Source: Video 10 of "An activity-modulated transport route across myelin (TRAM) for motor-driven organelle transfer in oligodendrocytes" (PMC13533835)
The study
The authors image fluorescent peroxisomes in mouse oligodendrocytes, in culture and in living mice, and test whether microtubules, motor proteins and neuronal activity matter for their behaviour.

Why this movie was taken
By caption and file order it is the in vivo recording: two-photon imaging through a cranial window over the forelimb motor cortex (layer 1) of reporter mice aged 10-15 months. Mice were imaged while free to walk on a treadmill, then under isoflurane; which state is shown is not stated. Grey should be tdTomato, filling oligodendrocyte cytoplasm including myelin's cytoplasmic spaces; green should be mEos2-PTS1, marking oligodendrocyte peroxisomes. The methods give one frame every 10 s for 20 min, from two z-planes. Scale bar 5 µm. The first usable frame reads 05:10 min; the last has no clock or green signal and carries a cyan arrowhead of unstated meaning. No label confirms that this is the in vivo movie.

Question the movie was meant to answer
Do individual peroxisomes in oligodendrocytes of a living mouse change position over minutes, and if so which ones and where?

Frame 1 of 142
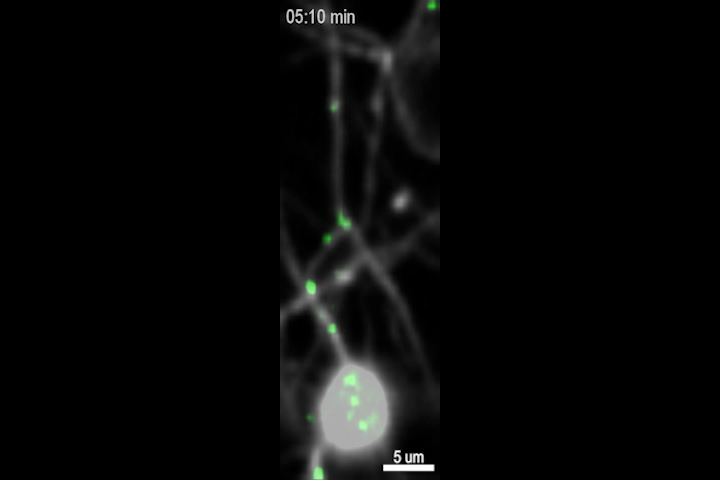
An oligodendrocyte is supplying distant myelin from one small cell body, and its peroxisomes are spread along that route. tdTomato fills the rounded soma, about 7 by 8 µm, and the thin processes leaving it. One process branches, and a branch appears to meet a long, straight process that is probably a myelin sheath, seen through its cytoplasmic spaces; overlap in depth could mimic some of these junctions.

Peroxisomes break down very-long-chain fatty acids, help make the plasmalogen lipids abundant in myelin, and handle hydrogen peroxide. In other cells most jiggle locally, while a minority make runs on microtubules driven by kinesin and dynein. Whether that happens in an adult mouse's oligodendrocytes is the question here: which peroxisomes move, and where.

At 05:10, mEos2-PTS1 marks several peroxisomes or clusters in the soma, others along the processes leaving it, a bright one near the first branch point, and an elongated pair where the branch reaches the putative sheath. A single one lies farther along that sheath. The larger spots may be several organelles that two-photon imaging cannot separate. Peroxisomes therefore already occupy sites well beyond the soma, but one frame cannot tell whether they are parked or in transit.

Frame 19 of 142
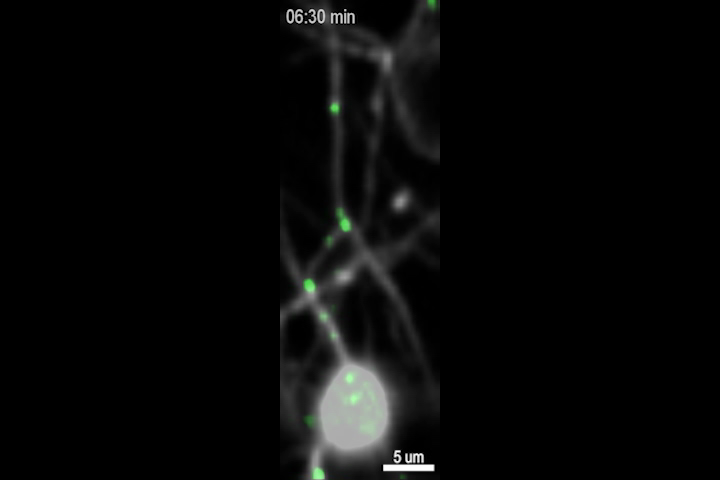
Most peroxisomes along the processes and the putative sheath stay put over these 80 s, while those in the soma keep rearranging. The organelle at the first branch point, the pair where the branch meets the sheath and the single one farther along all hold their sites. Their brightness rises and falls without net travel, which slight focus changes could explain. This persistence suggests parking, perhaps by tethering to ER or membrane or by lack of motor engagement; the movie cannot say which.

In the process between soma and branch point, one peroxisome shifts roughly 0.7 µm toward the soma, mostly by 05:40, then hovers there. A second, fainter one becomes clearer nearer the branch, but may have been there already. Such a short displacement fits local jiggling better than a sustained motor-driven run.

Somatic clusters change shape and the lower one fades by 06:20. Because the soma is deep, movement through the focal plane could contribute, so individual identities are uncertain.

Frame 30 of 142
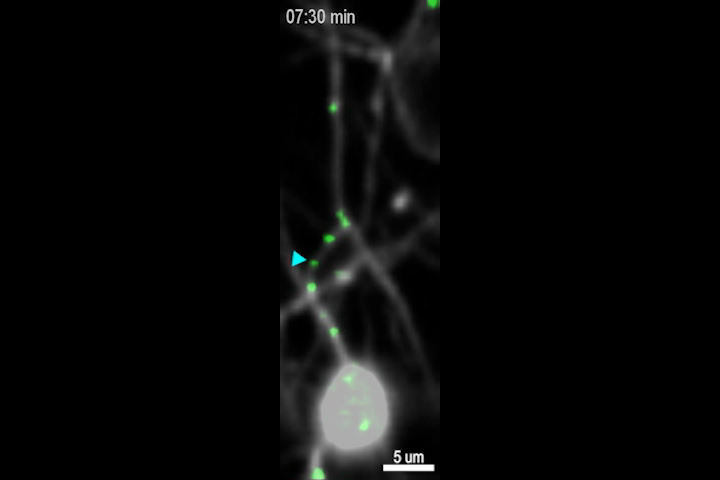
A peroxisome has probably broken away from the cluster at the first branch point and entered the branch leading to the putative sheath. The branch stretch is empty through 07:20; at 07:30 a small peroxisome sits there, about 2.4 µm beyond the branch point, with the authors' arrowhead beside it, while the branch-point cluster becomes smaller and dimmer. If it came from there, it averaged at least about 0.24 µm/s, within the range of motor-driven runs on microtubules in other cells and unlike the jiggling seen so far. Its departure was not captured, and the sheath-end pair dims too, so entry from another depth or a focus change remains possible.

The peroxisome midway along this branch brightens from its faint state at 06:30 but stays near its site, as do its neighbours along the soma process and the sheath. In the soma, a lower cluster is bright again, which fits movement in and out of focus.

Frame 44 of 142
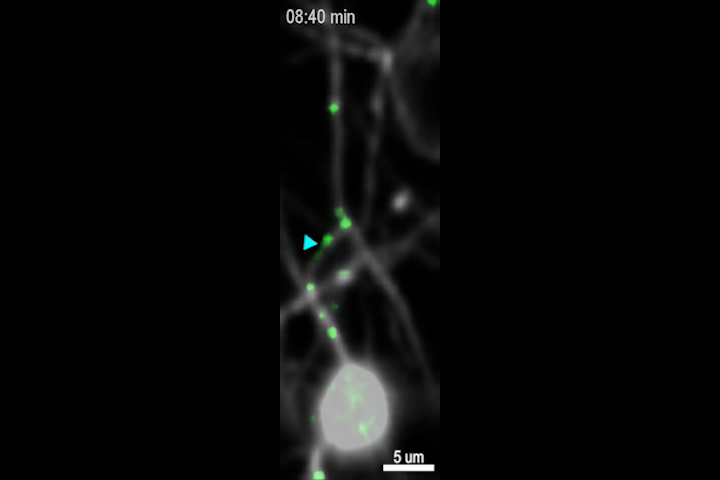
The peroxisome that entered the branch pauses for about a minute, then moves on toward the putative sheath. From 07:30 to 08:30 it stays within a few tenths of a micrometre of one site. By 08:40 that site is nearly empty, and the arrowhead marks the resident peroxisome about 2.6 µm farther along, with a faint tail trailing back toward the vacated site. If the traveller reached its neighbour, it averaged about 0.26 µm/s in one 10 s interval. This stop-and-go behaviour suggests intermittent motor engagement with microtubules. The tail could be an organelle caught moving or stretched into a tubule; a stationary one dimming out of focus is less likely. Overlap does not show fusion.

The branch-point cluster recovers only briefly, at 08:30, and otherwise holds well under half of the mEos2-PTS1 signal it had before 07:30. A loss that lasts strengthens the reading that this cluster released the traveller, although a lasting shift in depth could also lower it. The peroxisomes at the sheath end and farther along the sheath hold their sites, and somatic peroxisomes keep rearranging.

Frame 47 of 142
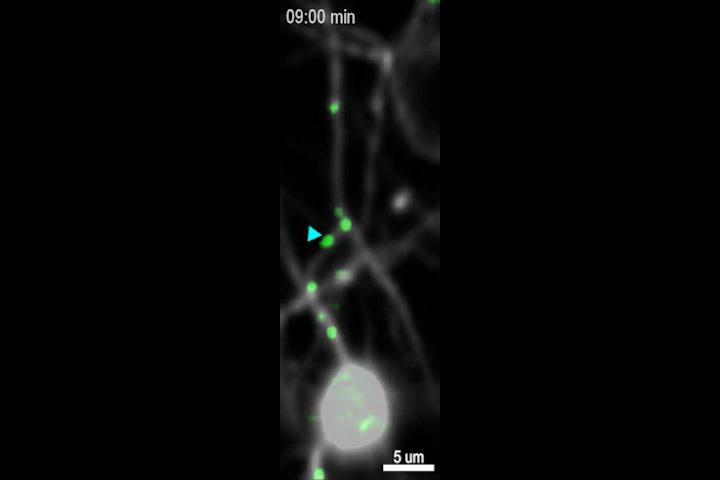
The travelling peroxisome has most likely reached the resident one in the branch and stopped beside it, at least for now. By 08:50 the faint tail is gone and mEos2-PTS1 at the resident's site is brighter and larger. At 09:00 the site holds one oblong spot lying along the branch, still about 2.4 µm short of the bright sheath-end peroxisome. At 08:50 the organelles at the branch point, the sheath end and along the soma process dim together, so a general focus change does not easily explain this gain, although local depth differences could contribute. The site now holds more signal than at any earlier time, which strengthens the arrival reading.

Two touching organelles below two-photon resolution would look like this. In other mammalian cells, peroxisomes make transient and longer contacts with each other (PMC7041636), and a study cited there reports no exchange of matrix or membrane markers, so docking is likelier than fusion. The motor may have detached, or the resident's site may favour anchoring.

The other process and sheath peroxisomes recover by 09:00 at unchanged sites, and somatic clusters keep changing shape.

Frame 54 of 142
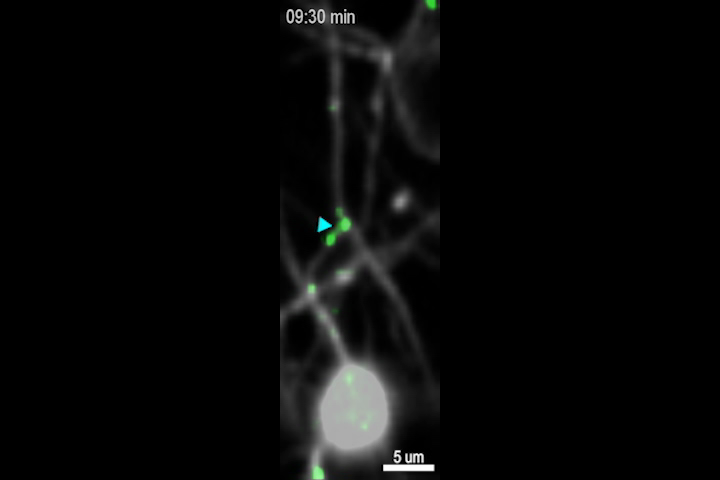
The travelling peroxisome, or the resident it met, has probably resumed the run after only a short stop. The combined spot in the branch is rounder but still in place at 09:20. By 09:30 it is smaller and narrower, and mEos2-PTS1 bridges the previously empty gap to the sheath-end peroxisome, where the arrowhead now points. One organelle, which could be either traveller or resident, seems to have left toward the sheath while the other stayed, about 0.4 µm nearer it. The site's signal falls back to roughly its level before the visit, as expected if one of two organelles left.

The bridge centre lies a little over 1 µm ahead, giving roughly 0.1 µm/s over 10 s. Separation after contact argues against lasting fusion or firm anchoring and fits motors pausing and re-engaging. A thin peroxisomal tubule spanning the gap could look the same.

Peroxisomes along the soma process and farther along the sheath dim without travelling, and somatic clusters shrink. Local focus shifts could explain both.

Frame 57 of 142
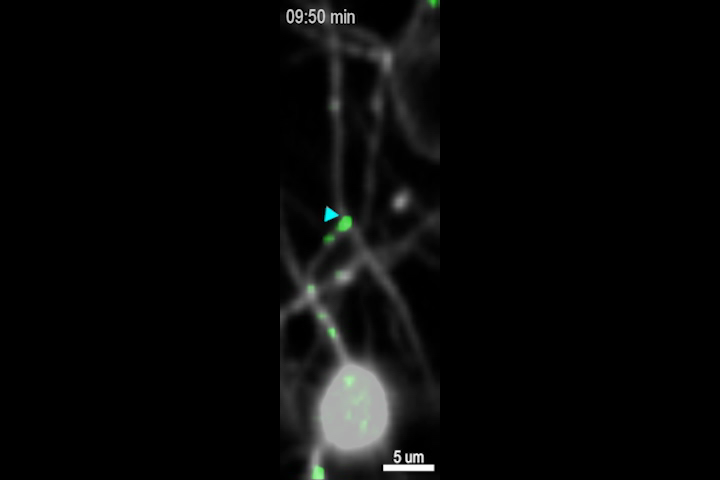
The travelling peroxisome has probably reached the junction of the branch and the putative sheath, where it now lies against the resident sheath-end peroxisome. At 09:40 the mEos2-PTS1 bridge is drawn up into that spot, stretching it back along the branch. By 09:50 the gap has reopened, the sheath-end spot is larger and oblong, and the junction holds about half as much signal again as it usually did before the bridge formed. This last step of about 1 µm in 10-20 s is slower than the earlier jump and fits a motor slowing or detaching at a crowded junction. A retracting tubule could look similar, but the gain at the junction fits delivery of an organelle better.

The peroxisome left behind in the branch keeps its site but dims. It was fainter still at 06:30, before any traveller arrived, so this dimming needs no second departure. The sheath-end spot's smaller partner fades by 09:50; it may have merged optically with the enlarged spot, moved away or left focus. Peroxisomes in the soma process brighten in place, so uniform dimming cannot explain its loss.

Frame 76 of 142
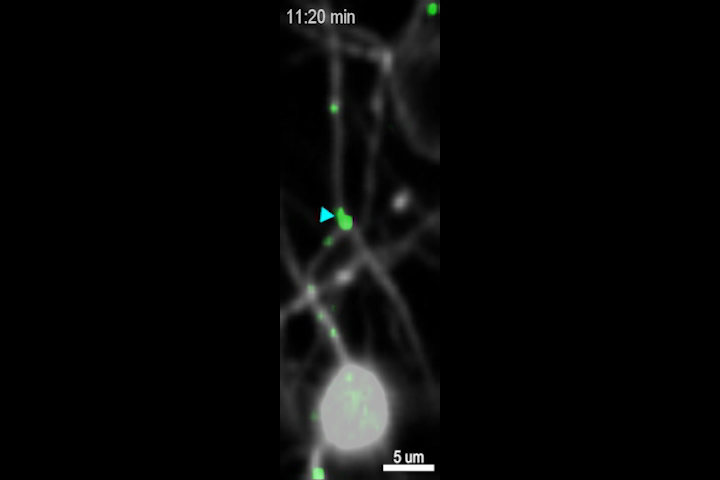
The traveller appears to be waiting at the mouth of the putative sheath. From 10:00 to 11:20 the junction cluster stays about half as bright again as before the traveller arrived, and no peroxisome runs onward.

At 10:00 a faint mEos2-PTS1 spot appears about 1.3 µm up the sheath from the cluster. This is the site the cluster's smaller partner held until 09:40, so the partner has more likely returned to view there than a new organelle entered. It brightens by 10:20, draws back into an oblong shape by 10:40-10:50, then projects again as a brighter lobe at 11:20. The lobe reaches no farther into the sheath than the partner did before, with its tip about 1.7 µm from the cluster's centre. Back-and-forth movement without net progress over 80 s fits brief motor engagement, tug-of-war between opposing motors or a tethered organelle flexing. The traveller may contribute to the brighter lobe, but entry into the sheath is not established.

The peroxisome left in the branch regains its brightness by 10:40 at nearly the same site. The peroxisome farther along the sheath also brightens in place, while somatic clusters keep rearranging.

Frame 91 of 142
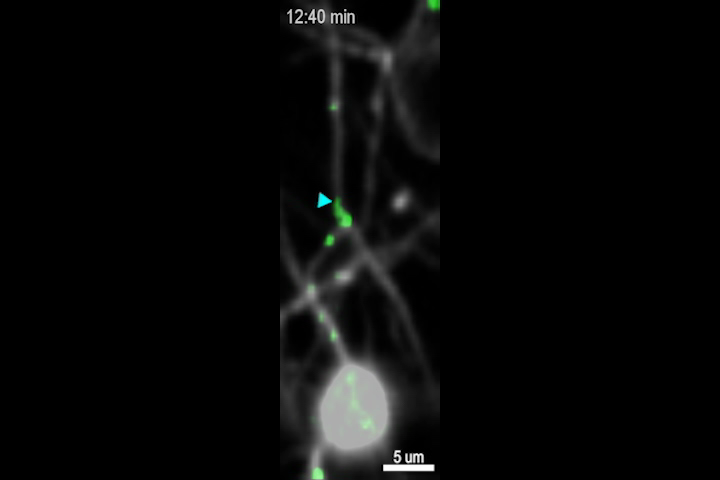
Peroxisome material is now reaching farther into the putative sheath than before, after about a minute held at its mouth. The lobe seen at 11:20 is drawn back by 11:50, and the junction cluster stays mostly compact through 12:20, with its extra brightness retained. By 12:40 a thin, dimmer mEos2-PTS1 strand runs from the cluster up the sheath, its tip about 2.5 µm from the cluster's centre, beyond the 1.7 µm that the lobe or the cluster's smaller partner reached earlier. The cluster itself is smaller as the strand appears, as expected if an organelle is being drawn out of it.

A motor on a sheath microtubule is probably pulling one peroxisome out, either stretched into a tubule, as motors and Miro1 can do in other cells (PMC5888202), or smeared by moving during the scan. The strand is still continuous with the cluster, so release has not been shown.

The peroxisomes in the branch, at the first branch point and farther along the sheath flicker but keep their sites, so the advance is local to the junction. Somatic clusters keep rearranging.

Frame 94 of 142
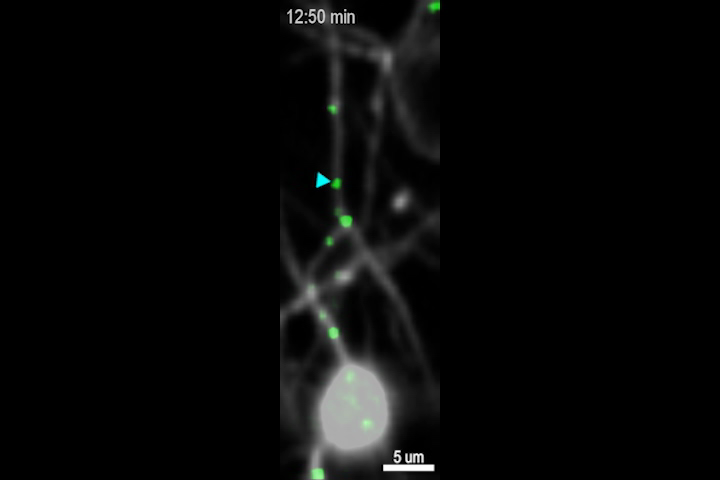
A peroxisome has now separated from the junction cluster and entered the putative sheath, the release that was missing at 12:40. Within one 10 s interval the continuous mEos2-PTS1 strand is replaced by a compact spot about 3.8 µm from the cluster's centre, with an almost signal-free stretch behind it. From the strand's old tip this is about 1.2 µm, so at least 0.12 µm/s on average, and faster if the organelle started nearer the cluster. That fits a motor pulling the organelle along a microtubule in the sheath's cytoplasmic channel. The junction cluster loses the extra brightness it gained when the traveller arrived at 09:40-09:50, so the organelle leaving now is probably the traveller or an equivalent exchanged for it.

A faint remnant a little over 1 µm from the cluster sits at the site the cluster's smaller partner held before, so it is probably that partner. It could also be the stub of a tubule cut by fission; the movie cannot distinguish these.

The resident farther along the sheath, over 7 µm ahead, and those in the branch and soma process change brightness but stay near their sites, so drift does not explain the advance.

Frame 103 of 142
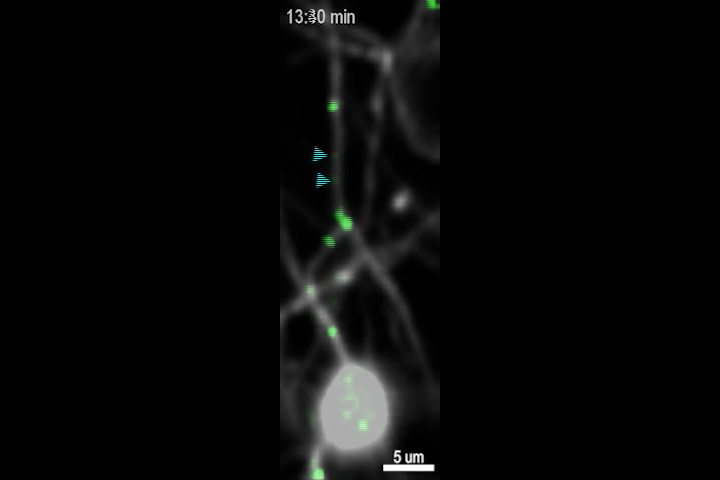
The peroxisome that entered the putative sheath pauses about 40 s at its first stopping place, then probably runs on. From 12:50 to 13:30 it keeps its site while mEos2-PTS1 there fades. The current frame interlaces 13:30 with the next time point, so its two faint spots are successive positions, not two organelles: the later one lies about 2.5 µm farther along. That averages 0.25 µm/s, matching the jumps in the branch and fitting a motor re-engaging inside the sheath. The signal is so weak that a different organelle coming into focus remains possible. Neighbours brighten as the traveller fades, so it has probably shifted in depth.

Behind it, the remnant at the junction becomes a thin strand at 13:10, then a brighter, thicker lobe still joined to the cluster. The lobe reaches no farther than the cluster's smaller partner did before the release, so that partner flexing at its old site explains it most simply, although a regrowing tubule is possible. The branch peroxisome lengthens in place, and the resident farther along the sheath stays put.

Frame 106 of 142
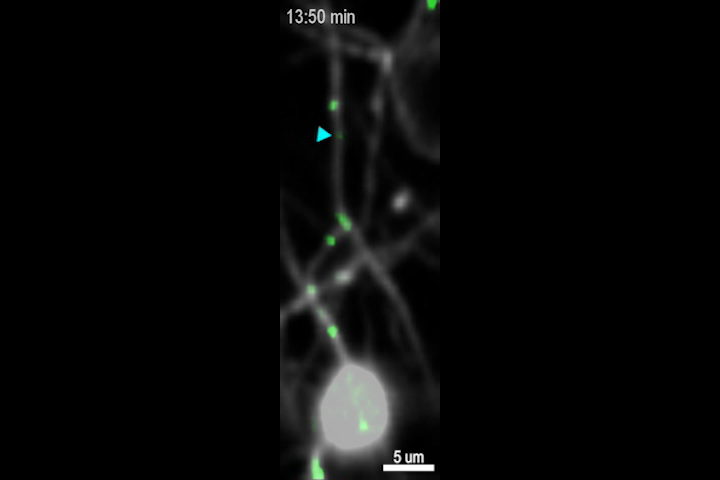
The peroxisome in the putative sheath now keeps running instead of pausing after a single jump. At 13:40 only the farther of the two faint mEos2-PTS1 spots remains, which supports the reading that they were successive positions. By 13:50 that site is empty and an equally faint spot lies about 2 µm farther along, or 0.2 µm/s. Two consecutive steps in the same direction, roughly 4.4 µm in 20 s, are hard to explain by diffusion or unrelated organelles drifting into focus. They fit a motor staying engaged on a sheath microtubule; its type and the microtubule's polarity are unknown. The spot also shifts slightly across the sheath, perhaps following a cytoplasmic channel that winds around the axon.

The resident, about 3 µm ahead, stays put. The junction lobe remains attached as the cluster dims, so no second release is evident. The branch peroxisome dims, then returns compact at its site, so its lengthening was transient.

A second movement starts in the process leaving the opposite side of the soma. A small mEos2-PTS1 projection extends about 1 µm from the bright cluster there toward the soma, into a stretch that had held almost no signal. Not every peroxisome outside the traveller's path is therefore still.

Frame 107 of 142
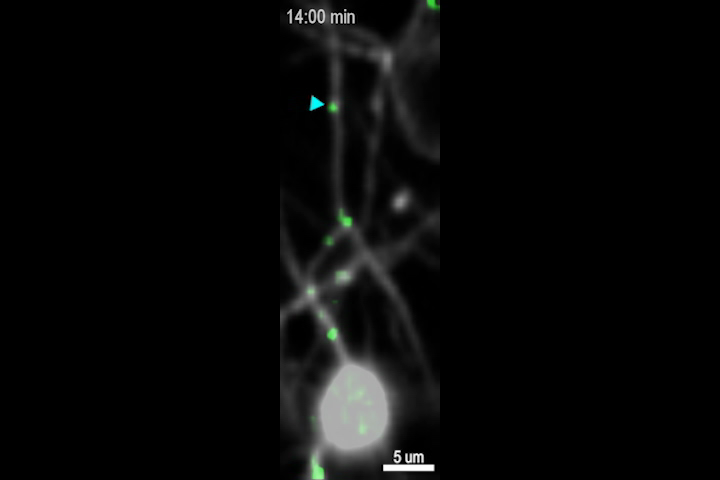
The running peroxisome has probably reached the resident farther along the putative sheath. Its 13:50 site is empty at 14:00, nothing is left in the roughly 3 µm between that site and the resident, and the arrowhead now marks the resident. If it arrived, it averaged about 0.3 µm/s, a little faster than the two preceding steps, so one motor-driven run would have covered about 7.5 µm in 30 s.

The combined spot is rounder but no larger, and only about 0.2 µm nearer the junction, which is within its jitter. A traveller this faint would add little mEos2-PTS1, so fading out of focus just short of the resident remains possible. As in the branch, overlap cannot distinguish contact from passing.

At the junction, the attached lobe projects into the sheath more distinctly again without releasing. The branch peroxisome dims in place. Signal returns to a swelling of a crossing process where it also showed around 08:40-09:00, so a focus change is likelier than delivery. In the process below the soma, the small projection toward the soma is still out but not detached.

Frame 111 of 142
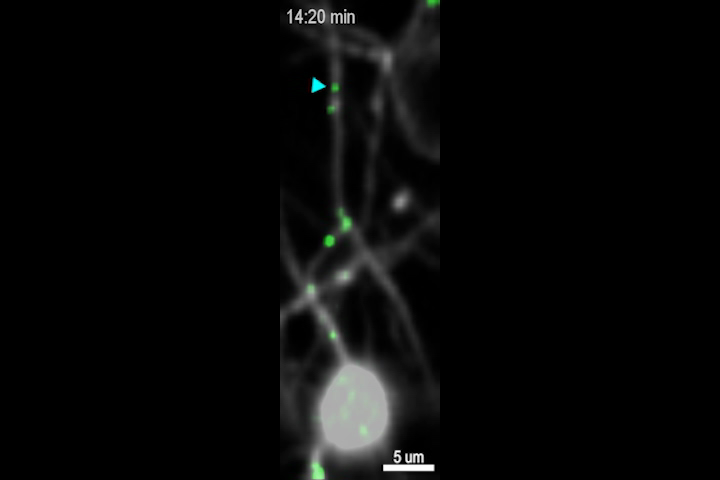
A peroxisome has left the resident's site and moved farther along the putative sheath, away from the soma. At 14:10 mEos2-PTS1 at that site is brighter and sends out a thin strand about 1.5 µm long. By 14:20 two compact spots lie about 2.2 µm apart with a signal-free gap between them, the leading one about 2 µm beyond the old site. Most of the advance came in the first 10 s, close to 0.2 µm/s.

At 14:10 the site and strand together carry more signal than the resident alone showed at any earlier time, which strengthens the case that the traveller arrived at 14:00. The leading spot is now the brighter of the two, and much brighter than the traveller was at 13:50. The resident may have left in its place, or the traveller may have come back into focus. The resident being drawn into a tubule and cut by fission would look similar but explains the added signal less well. The spot left behind sits beside a tdTomato-rich swelling, perhaps a cytoplasm-filled parking site.

The junction lobe remains attached. The branch peroxisome brightens and the soma-process one dims, both in place, so the advance is local.

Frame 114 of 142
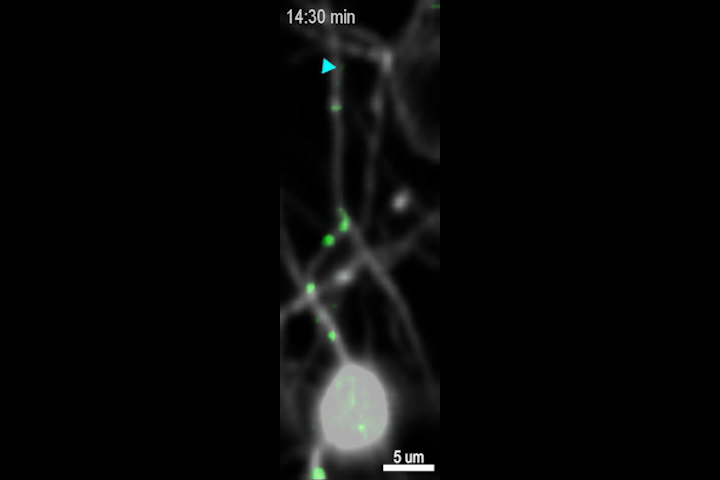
The leading peroxisome has probably kept moving outward along the putative sheath, without the minute-long pause seen earlier. Its 14:20 site has nearly emptied by 14:30, and the arrowhead marks a very faint mEos2-PTS1 spot about 2 µm farther along, at the sheath's edge. That averages 0.2 µm/s, again fitting a motor-driven step. An even fainter trace between the two could be a smear from movement during the scan, or a thin tubule. The identity is weak, because so much signal was lost: the organelle may instead have slipped out of focus near its old site.

The peroxisome left behind gains almost no ground along the sheath, but shifts about 0.5 µm across it, onto the tdTomato-rich swelling. That is consistent with local mobility at a possible parking site, although its flattened shape suggests movement during the scan.

The junction lobe thins but stays attached. Peroxisomes at the first branch point and in the soma process brighten in place, so general dimming does not explain the leader's loss. In the process below the soma, the projection toward the soma has been drawn back, so it was local probing rather than a run.

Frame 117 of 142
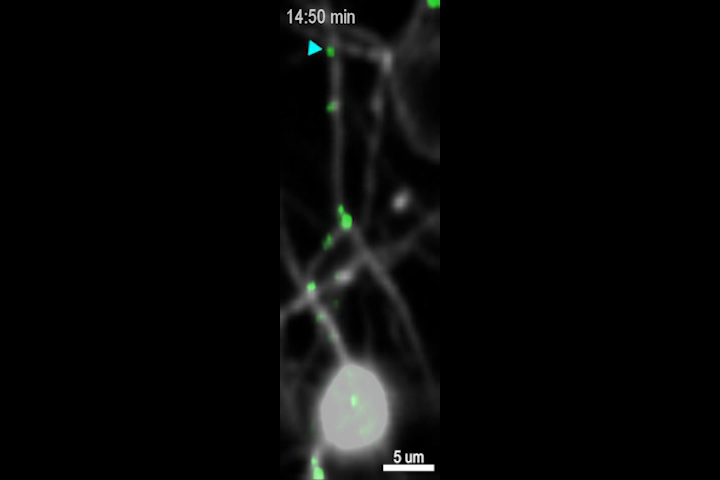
The leading peroxisome has gone farther out along the putative sheath and then stopped. By 14:40 a much brighter mEos2-PTS1 spot lies about 1.4 µm beyond the faint 14:30 site, or about 0.14 µm/s, but it gains only some 0.2 µm by 14:50. The reappearance strengthens my weak identification at 14:30: the dim organelle was probably the traveller, moving or out of focus. A different organelle coming into focus is still possible.

The organelle also crosses about 1 µm from one edge of the sheath to the other, as a channel winding around the axon might produce. The one left behind shifts about 0.4 µm the same way, so part of this may be scan misregistration. The pause, near where another process meets or crosses the sheath, fits motor detachment or tethering.

The junction lobe condenses into a bead about 1.3 µm from the cluster's centre, still touching it and at the smaller partner's old site, so no second release is shown. The branch peroxisome lengthens and dims in place, and those in the soma process flicker at their sites. Below the soma, a small bead again stands off the bright cluster toward the soma, about 1 µm out, which fits repeated probing there too.

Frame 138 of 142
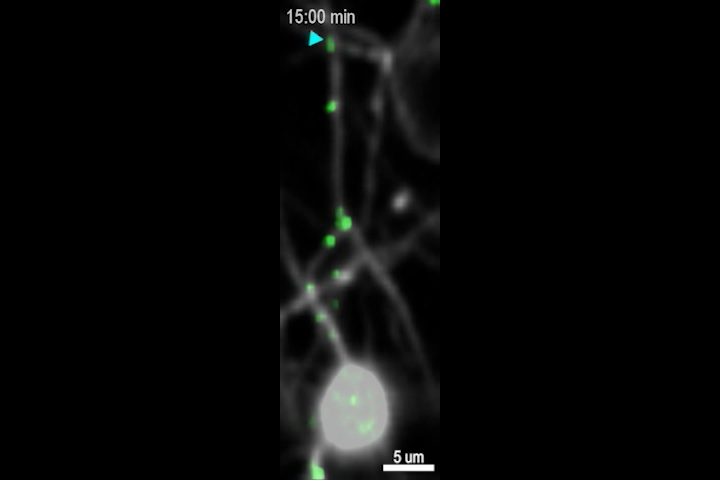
The leading peroxisome has probably started edging outward again along the putative sheath after its brief stop. At 15:00 its mEos2-PTS1 spot lies about 0.6 µm farther from the soma, dimmer at its peak and stretched along the sheath, while the one left behind only brightens in place. This advance, about 0.06 µm/s, is slower than the earlier jumps. It fits a motor re-engaging late in the interval or pulling a still-tethered organelle, although smearing during the scan could also lengthen it. The clock stays at 15:00 to this frame, so the apparent stillness is a held image, not a new pause.

If the successive sightings trace one organelle or a relay, material has covered roughly 22 µm since 07:30, averaging only about 0.05 µm/s, because waiting took most of the time, chiefly at the junction. Two of the waits, midway in the branch and at the first stop inside the sheath, were at sites with no resident peroxisome.

The junction lobe dims and shortens slightly but stays attached. The branch peroxisome is compact and bright again at its site, and somatic clusters keep rearranging.

